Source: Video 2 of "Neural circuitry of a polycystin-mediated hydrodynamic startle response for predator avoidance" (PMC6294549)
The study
The authors examine how planktonic larvae of the marine annelid Platynereis dumerilii behave when the surrounding water is disturbed, and which sensory cells, genes and neural circuits are involved.

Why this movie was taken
It is part of the basic description of behaviour. A nectochaete larva (about 3 days old, presumably wild type) is glued by its trunk to a glass-bottom dish, so its locomotor cilia can beat while it stays in place. A thin tungsten filament driven by a small motor is placed in front of the head (right side of the frame) and vibrated briefly. Fluorescent 1 µm beads in the water (bright dots or streaks) show water flow around the larva. Similar recordings were made at 230–350 frames per second. The printed clock is in ms relative to stimulus start (first frame -40, last 334). Scale bar 100 µm. The caption mentions low, intermediate and high stimulus strengths; it is unclear whether this file holds all three, in which case the clock may restart.

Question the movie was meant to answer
How do the larva and the water flow around it compare before and after a vibration, and does this depend on its strength?

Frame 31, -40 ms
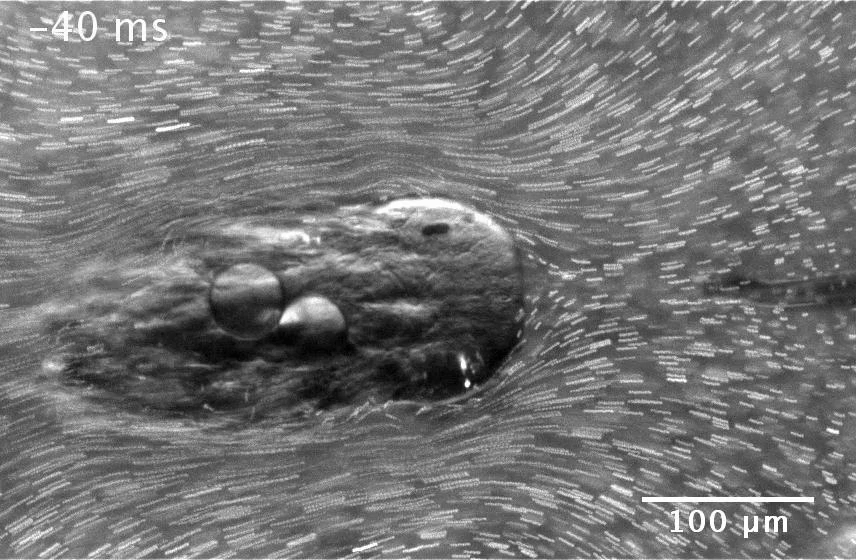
The swimmer here is a three-day-old annelid larva whose bands of multiciliated cells, around the head–trunk boundary and the trunk segments, normally drive it head-first. Because the trunk is glued down, the same beating pumps water past the body instead. Ciliomotor neurons are known from other work to coordinate beating and arrests in these larvae (PMC5531833), while muscles bend the trunk and move the chaetae-bearing parapodia. The head carries pigmented eyes, one probably visible as a dark spot, and the large clear spheres in the trunk are probably lipid droplets of the yolk-rich midgut cells, a food store.

An opening card, "Closures + No Elevation", announces the response the authors scored in this trial: presumably cilia that stop and fold, without raised parapodia. The filament, roughly 100 µm ahead of the head, will test whether sensory cells detect water vibration and pass it to cilia, muscles or both.

At 40 ms before onset, the larva appears to be in its cruising state. Long, smooth bead tracks converge on the head and sweep along both flanks, as expected if the cilia are beating; short curved tufts along one flank are probably cilia caught in mid-stroke. A single frame cannot give flow direction, which is presumably head to tail. The trunk is extended and slender, and no chaetae stand clear of it, so the parapodia seem relaxed.

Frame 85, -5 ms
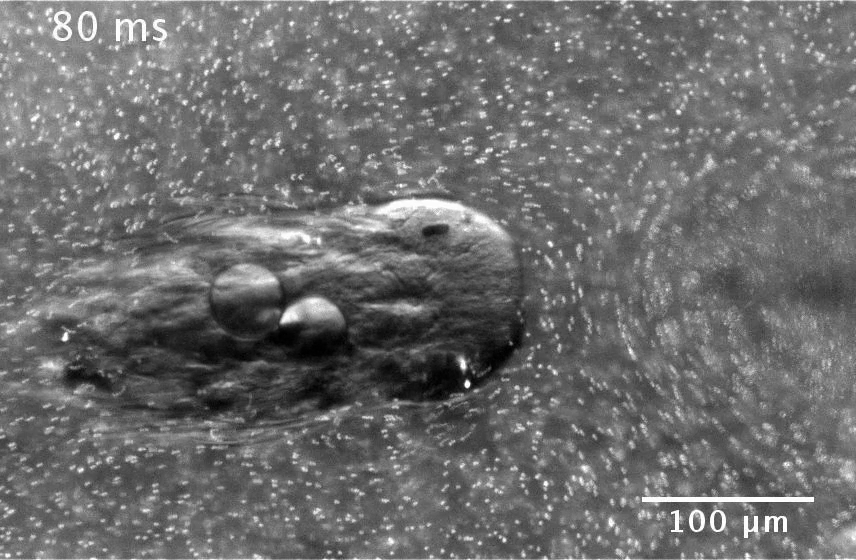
The larva has stopped its water current: its locomotor cilia have most likely arrested together within about 40 ms of stimulus onset. Beads far behind the filament drift tailward at roughly 0.25 mm/s until then, and the leading ends of their tracks stop advancing between about 27 and 40 ms on the printed clock. Each image pools roughly the previous 50 ms, so the older parts of the tracks linger and shrink to dots only by 80 ms; the slow-looking fade is really an abrupt stop. Direct disturbance by the filament explains the arcs ahead of the head, but not the stillness far behind it. Water at this scale loses momentum within milliseconds, so lost flow closely reports lost ciliary drive.

Head-to-tail coordination this fast suggests neural relay from vibration-sensitive cells; in earlier work on these larvae, cholinergic ciliomotor neurons trigger whole-body arrests (PMC5531833). The trunk neither bends nor visibly shortens. Fine arcs along both flanks might be folded cilia or slight parapodial movements, but no clear chaetal spreading is visible.

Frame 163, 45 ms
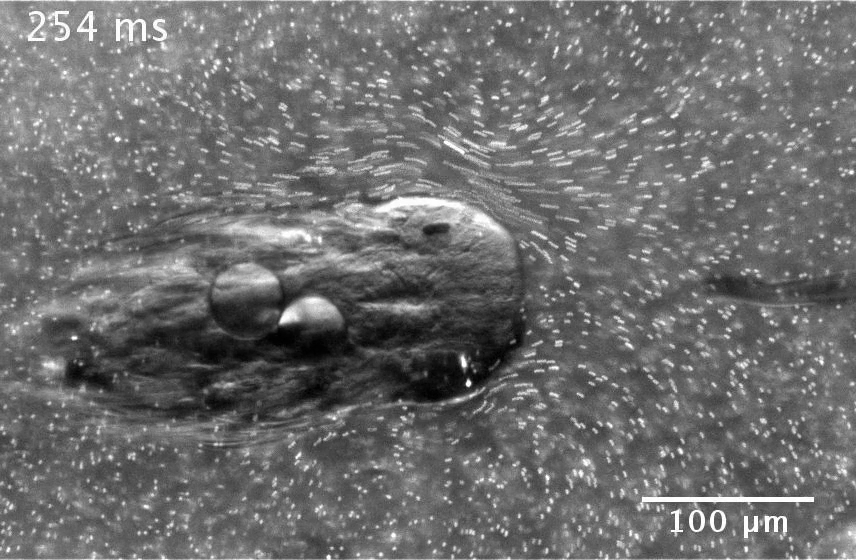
The larva ends its ciliary arrest and begins pumping water again, with the cilia restarting on one side before the other. The filament is nearly at rest by 133 ms, yet the beads stay as dots along head and trunk until at least 160 ms. Stillness that outlasts the stimulus strengthens the case for a neurally held arrest over direct mechanical disturbance.

By 187 ms, short tracks reappear beside the head on the eye-bearing side, probably drawn by the ciliary band at the head–trunk boundary. They lengthen and spread through 214 and 254 ms, so drive builds over tens of milliseconds; the opposite flank shows only weaker, later flow, and water around the rear trunk remains slow. The arrest signal has probably decayed, letting the cilia resume their own rhythm; the lopsided recovery could reflect unequal release, or tilt and mounting.

The trunk holds its posture. The fine flank arcs persist through rest and restart, so they are poor evidence of parapodial movement.

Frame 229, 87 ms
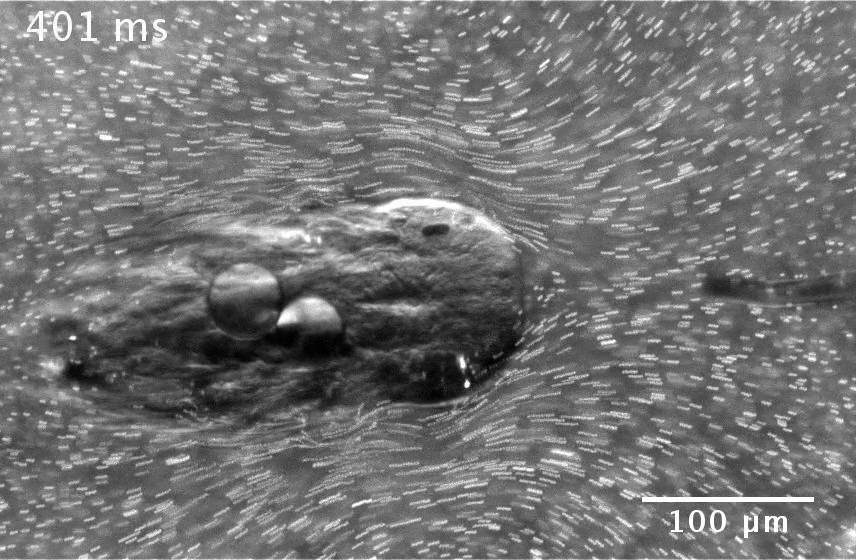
The larva brings its lagging side back into action and regains a two-sided current, most likely as the remaining ciliary bands escape arrest. Near 267–294 ms on the printed clock, the flank opposite the eye spot shows only a small patch of curved bead tracks beside the trunk behind the head, suggesting that a trunk band there restarts before the head–trunk band. Between 321 and 347 ms that side recovers abruptly, with long tracks wrapping the head, and by 401 ms both flanks draw in water from well ahead.

The rapid late recovery fits neural release of a coordinated band better than slow mechanical recovery, though tilt or mounting could still explain the delay between sides.

The fine arcs along the lagging flank and a bright line at its head margin fade as flow returns, so these were probably stilled cilia lying along the body, not parapodia. The trunk stays straight: the visible response is ciliary, without an evident muscular startle.

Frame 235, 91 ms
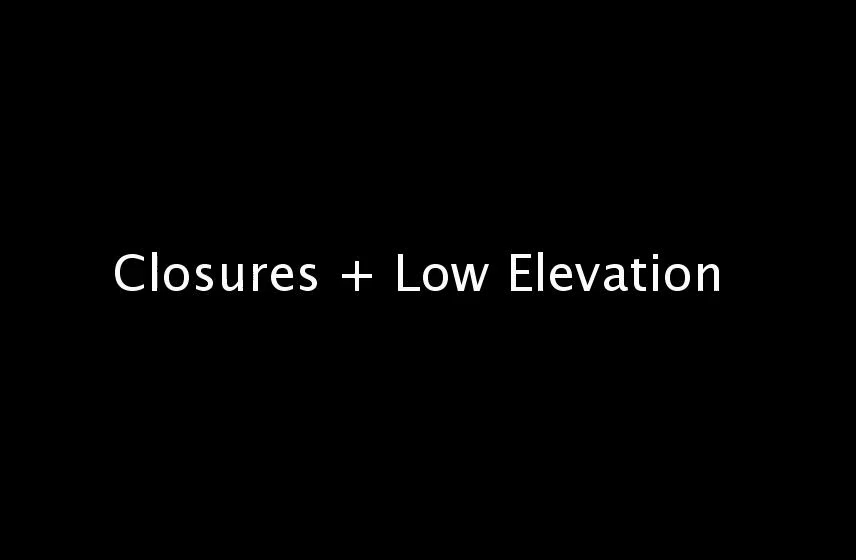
No new behaviour can be seen here: the first recording ended with the larva pumping water along both flanks, and a title card, "Closures + Low Elevation", introduces another trial. The opening card called the first one "Closures + No Elevation", so the movie is sorted by response class, and the clock will probably restart.

The wording suggests that the larva's response is graded. "Closures" presumably means that the cilia stop and fold against the body, which fits the lost current and the fine arcs seen along the flanks in the first trial. "Elevation" presumably means that muscles raise the parapodia, and the straight trunk and unmoved outline of the first trial agree with its label. Neither card states the stimulus strength.

If weaker vibration gives closure alone, the ciliary arrest circuit probably has a lower threshold than the motor neurons driving the parapodial muscles. A weak disturbance would merely halt swimming, while a stronger one would add a startle posture; in other work, startled larvae contract the whole body and raise the parapodia (PMC9876572). The coming frames must test this.

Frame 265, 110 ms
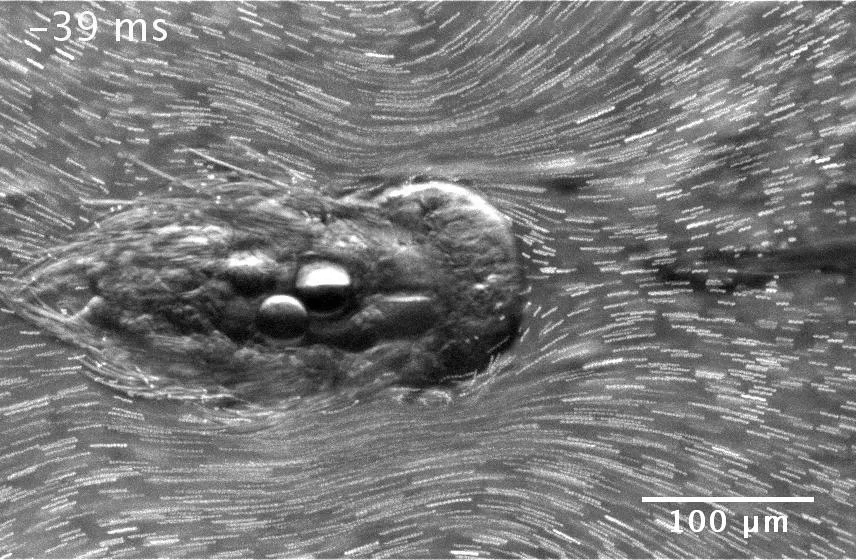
A larva in the second trial is cruising against its glue, 39 ms before the stimulus on the restarted clock. Its ciliary bands are evidently active along both flanks: long, smooth bead tracks funnel in from ahead of the head, crowd beside the head and trunk, and fan out behind. Small curved tufts at the head–trunk margin on one side are probably cilia of the main band caught in mid-beat. This two-sided drive suggests that any left–right difference in a later arrest would not simply be inherited from the resting state.

The parapodial muscles appear relaxed, as the chaetae sweep backward, closely along one flank and at about 20° off the other, and the rear bundles converge into a narrow point behind the tail. That resting angle matters: "low elevation" can be claimed only if the chaetae swing outward from here. No response has begun. The gut droplets differ in number and arrangement from those of the first larva, so this is almost certainly another animal, and differences from the first trial may reflect individual or mounting as well as stimulus strength.

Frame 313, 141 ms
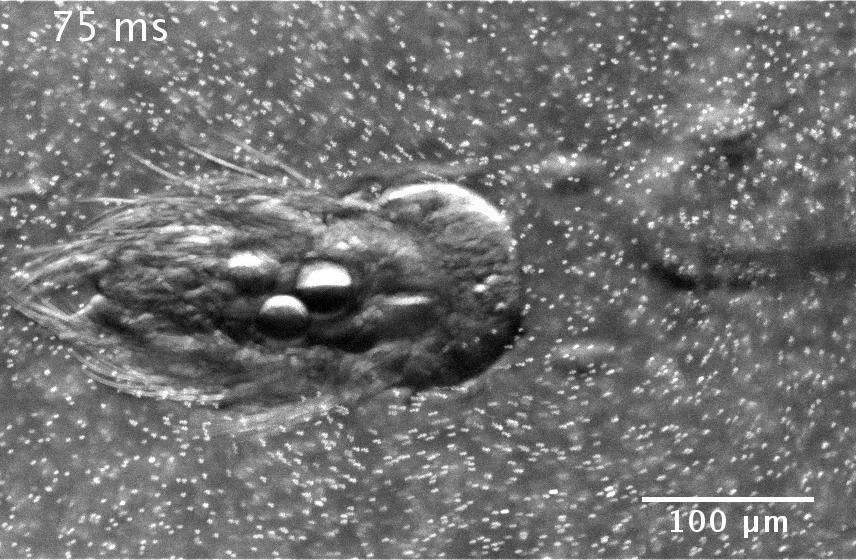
The larva has halted its cilia again, so even a trial labelled for parapodial elevation begins with closure. At 18 ms long bead tracks still line both flanks. By 32 ms the filament scrambles nearby beads while the trunk current is only starting to slow; the leading ends of flank tracks stop advancing by about 47 ms, and by 75 ms most beads are dots, even beside the tail. The timing resembles the first trial, so the same fast arrest pathway is probably engaged. Short residual dashes beside the head, opposite the raised chaetae, suggest slow leftover flow.

The curved tufts at the head margin disappear, and a fine backward-pointing sheaf appears beside the anterior trunk on that side, probably trunk-band cilia stilled after closure. On the other flank, the chaetae separate more clearly only because the flow around them has gone: their angle is still within about 1° of the resting 20°. The parapodial muscles have therefore not yet visibly moved them, the trunk stays straight, and cilia are the first effector to respond.

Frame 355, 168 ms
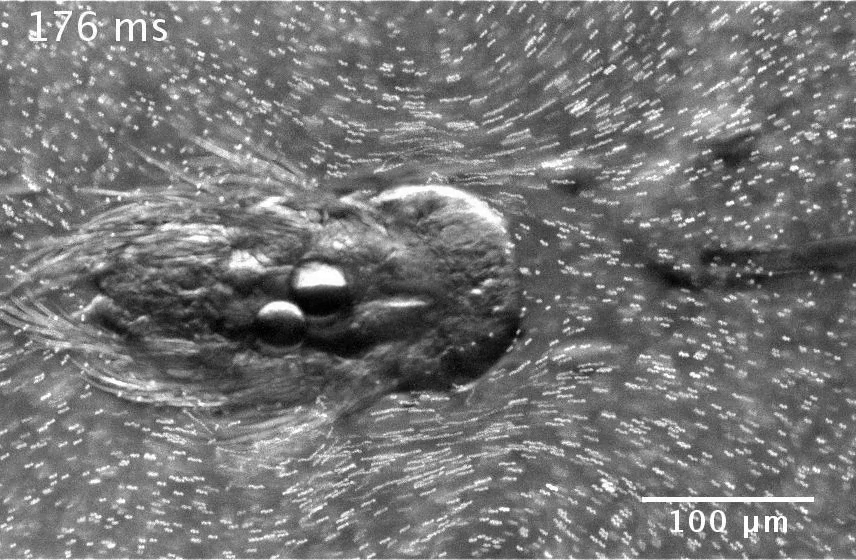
The larva raises its parapodia modestly while its cilia are still closed, then releases the cilia and pumps along both flanks almost together. Between about 104 and 133 ms on the printed clock a long chaeta on the spread flank swings from about 20° to 25° off the trunk, and the tip of another lifts by roughly 6 µm by 162–176 ms. Over the same interval the bundle behind the tail opens from a tight point into a fan. The gut droplet moves a few micrometres tailward from about 100 ms onward, probably through weak contraction of trunk muscles. This is low elevation, and it begins some 60 ms after the current stopped.

Through 118 ms the beads remain nearly still around head and trunk. At 133 ms short dashes appear only beside the folded sheaf at the anterior trunk; by 148 ms tracks lie beside the head on both sides, and between 148 and 176 ms small curled tufts stand off the head margin on the flank with the raised chaetae, probably head–trunk cilia unfolding into beat. Trunk and head bands thus restart within about 15–40 ms of each other. In spontaneous arrests the head–trunk band leads instead, by about 19 ms (PMC5531833).

This nearly symmetrical restart, unlike the first trial's delay between sides, fits a shared release of the ciliomotor circuit. The arrest was no longer than before, so muscle activity did not prolong it.

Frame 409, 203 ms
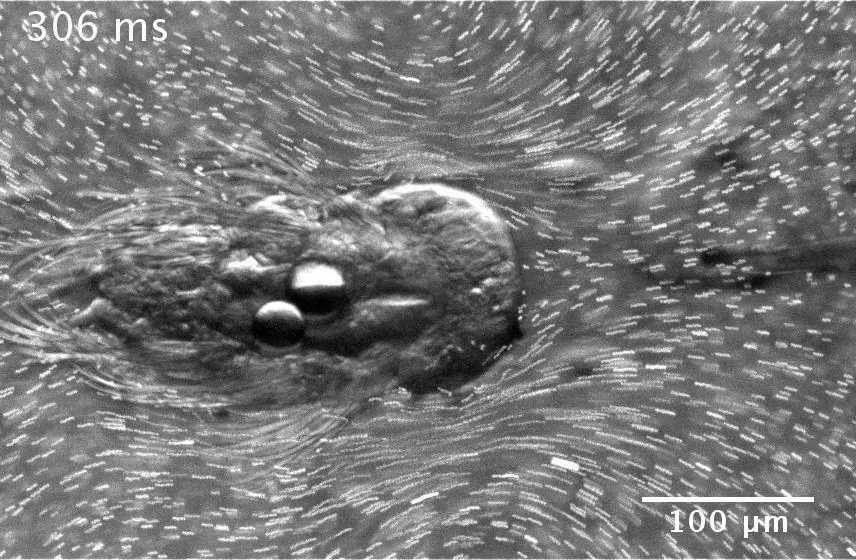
The larva rebuilds a full two-sided current while its parapodia stay slightly raised. Between 176 and 306 ms on the printed clock, bead tracks lengthen, first beside the anterior trunk and head flanks, then ahead of the head, where water again funnels in from near the filament. Curved tufts keep appearing at the head margin, probably head–trunk cilia caught in beat, so head and trunk bands now work together and drive grows over more than 100 ms.

The chaetae do not return to their resting place. The bundle behind the tail remains an open fan at 306 ms, wider than at the start of the trial, and the lifted bristles on the spread flank stay several micrometres above their resting line, though moving beads make them harder to separate. Parapodial motor drive, or slow muscle relaxation, therefore outlasts ciliary arrest by well over 100 ms.

The main gut droplet continues tailward, reaching roughly 5 µm from its resting position, while the head front hardly moves and the trunk stays straight. Weak trunk-muscle contraction could explain this, although slight drift against the glue as the cilia pull again may contribute.

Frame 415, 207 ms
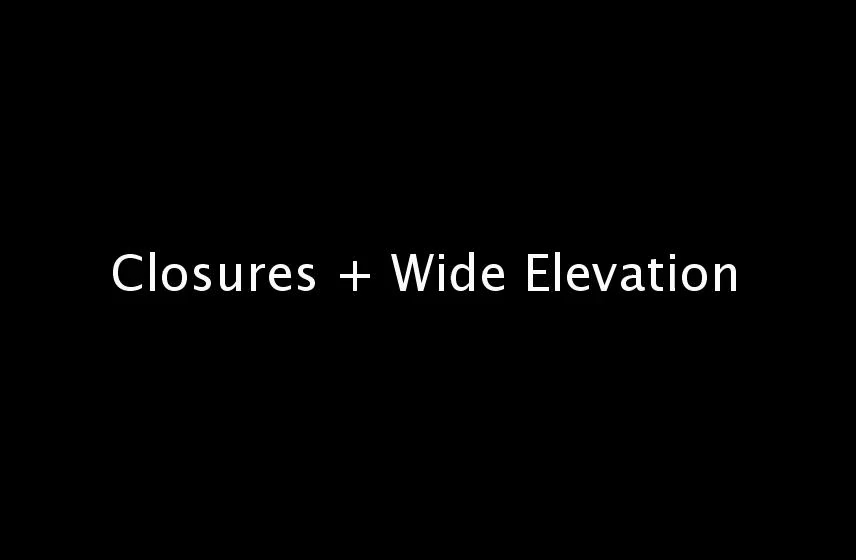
The larva shows no new behaviour here: the second trial ended with water being pumped along both flanks and the trunk straight, and a card reading "Closures + Wide Elevation" introduces a third. The authors thus score three response classes, with ciliary closure common to all and parapodial elevation absent, low or wide. The modest, lasting chaetal spread of the second trial fits their "low elevation".

If the cards follow rising stimulus strength, which they do not state, closure would behave as a low-threshold, nearly all-or-none response, while parapodial muscle output grows as more sensory cells or motor neurons are recruited. The filament in the second trial did not visibly stir the water more than in the first, however, so different larvae may also differ in threshold. The next trial should show chaetae swinging well away from the trunk on both sides. Whether they rise with, before or after the loss of flow will indicate whether muscles and cilia share one fast command.

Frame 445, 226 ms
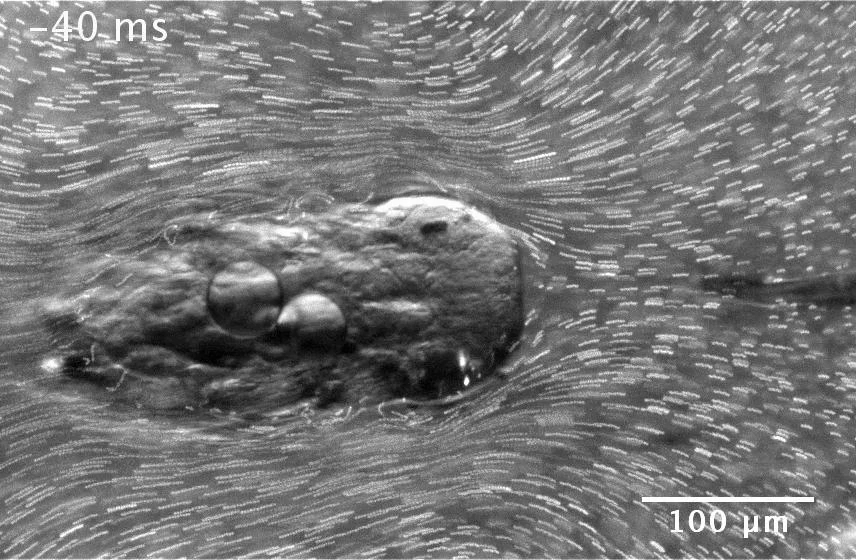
The larva in the third trial is cruising against its glue, 40 ms before the stimulus on the restarted clock, so its ciliary bands have not yet been told to stop. It is almost certainly the larva of the first trial: its two gut droplets, the dark head spot and the bright paired glints match in shape and place. Any difference from that closure-only response will therefore be a difference within one animal, presumably due to the stimulus or its recent history.

Bead tracks funnel toward the head and become dense, nearly continuous lines along both flanks before fanning out at the tail, as expected if trunk and head–trunk bands are both beating. Small curved strands along both trunk margins and behind the head are probably cilia caught at different phases of their stroke.

The parapodial muscles seem relaxed: the trunk tapers smoothly to the tail, and no chaetae stand clear of either flank, though moving water and beads could hide fine bristles. This streamlined resting shape is the reference for "wide elevation", since any bristles later projecting sideways would mark a real muscular response. No response has begun.

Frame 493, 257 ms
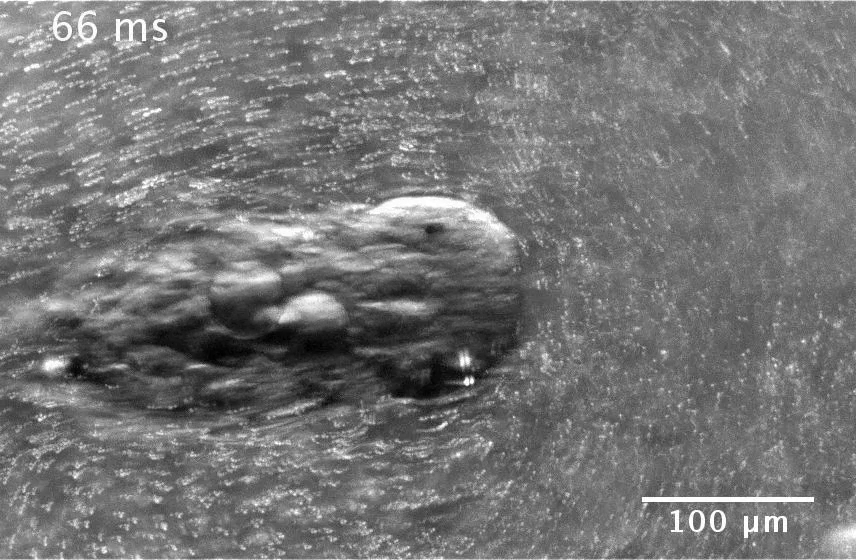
The larva is losing its water current while a much stronger vibration shakes it; no muscular response can yet be separated from that shaking. The filament moves by 13 ms on the printed clock, zigzags beads ahead of the head by 26 ms and blurs them across the whole region in front by 53 ms, far beyond the disturbance in the first trial of what appears to be the same larva. At 40 ms the flanks still carry tracks and the gut droplets remain sharp.

By 66 ms the droplets, eye spot and trunk texture smear lengthwise, but the head glints first shift about 3 µm headward and then tailward, and an out-of-focus object in the dish away from the larva smears as well. Back-and-forth shaking therefore explains most of the movement. A PKD1-1 mutant larva given a strong stimulus in the same study smears in the same way without a startle posture. Some contracting trunk muscle could be hidden in the blur.

Flank tracks have broken into short dashes and the curled cilia are no longer distinct, consistent with closure, although the shaking water makes flow harder to read than before. Fine arcs beside one flank could be chaetae or folding cilia, so wide elevation is not yet clear.

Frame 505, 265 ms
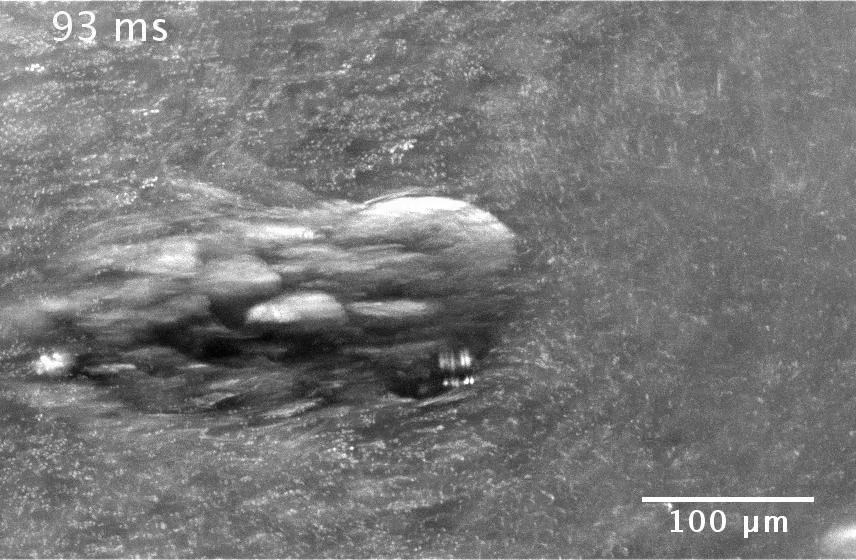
The larva now adds parapodial muscle to its closure: between 80 and 93 ms on the printed clock, the flank opposite the bright paired head spots begins to open. Fine strands fan outward and backward from the trunk, where the margin was still fairly smooth at 66 ms. These are probably chaetae swung out by parapodial muscles, although stilled trunk-band cilia could contribute. The other flank shows only short oblique bristles close to the body, so wide elevation on both sides is not yet established.

The head spots multiply into a lengthwise series spanning from about 3 µm headward to 12 µm tailward of their resting place, and the gut droplets stretch lengthwise with them. Old and new positions are pooled in one image, and the strong vibration is still shaking the body, so this series does not by itself show longitudinal muscle shortening. Bead tracks have shrunk nearly to dots or blur, consistent with closure before the fan opens. Visible spreading therefore follows flow loss here, perhaps because muscle force builds more slowly, but shaking could hide its first movement.

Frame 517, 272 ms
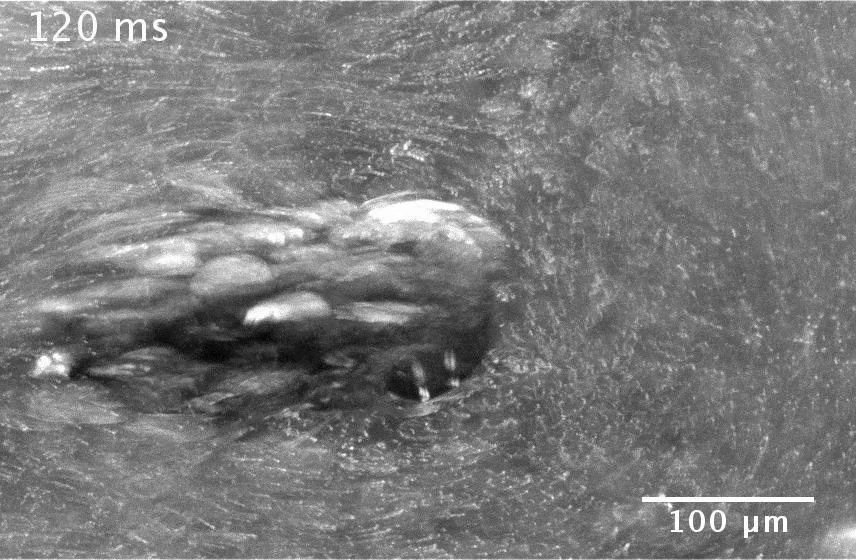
The larva pulls its head back toward the glued trunk, probably as longitudinal muscles shorten the body. Between 93 and 107 ms on the printed clock a new pair of eye-spot glints appears roughly 23 µm tailward of the resting position and about 11 µm beyond the farthest point reached in the preceding shaking. It is tilted and shifted sideways, and it is still there at 120 ms while the older glints fade. A step that large, rotated and maintained is not more shaking but true retraction, with slight head rotation. The front of the head retreats with it, while the gut droplets slip less and stay smeared.

Water moves again by 120 ms: short, curved tracks appear along both flanks and ahead of the head. The fine arcs folded against both head margins persist, so the head–trunk cilia are probably still closed. Body shortening and outward-swinging parapodia may therefore be displacing this water, although early trunk-band beating is possible.

Strands now fan broadly from the rear trunk on one side, with a smaller spray on the other. This favours bilateral chaetal elevation, but bead tracks overlap them, so its full extent remains uncertain.

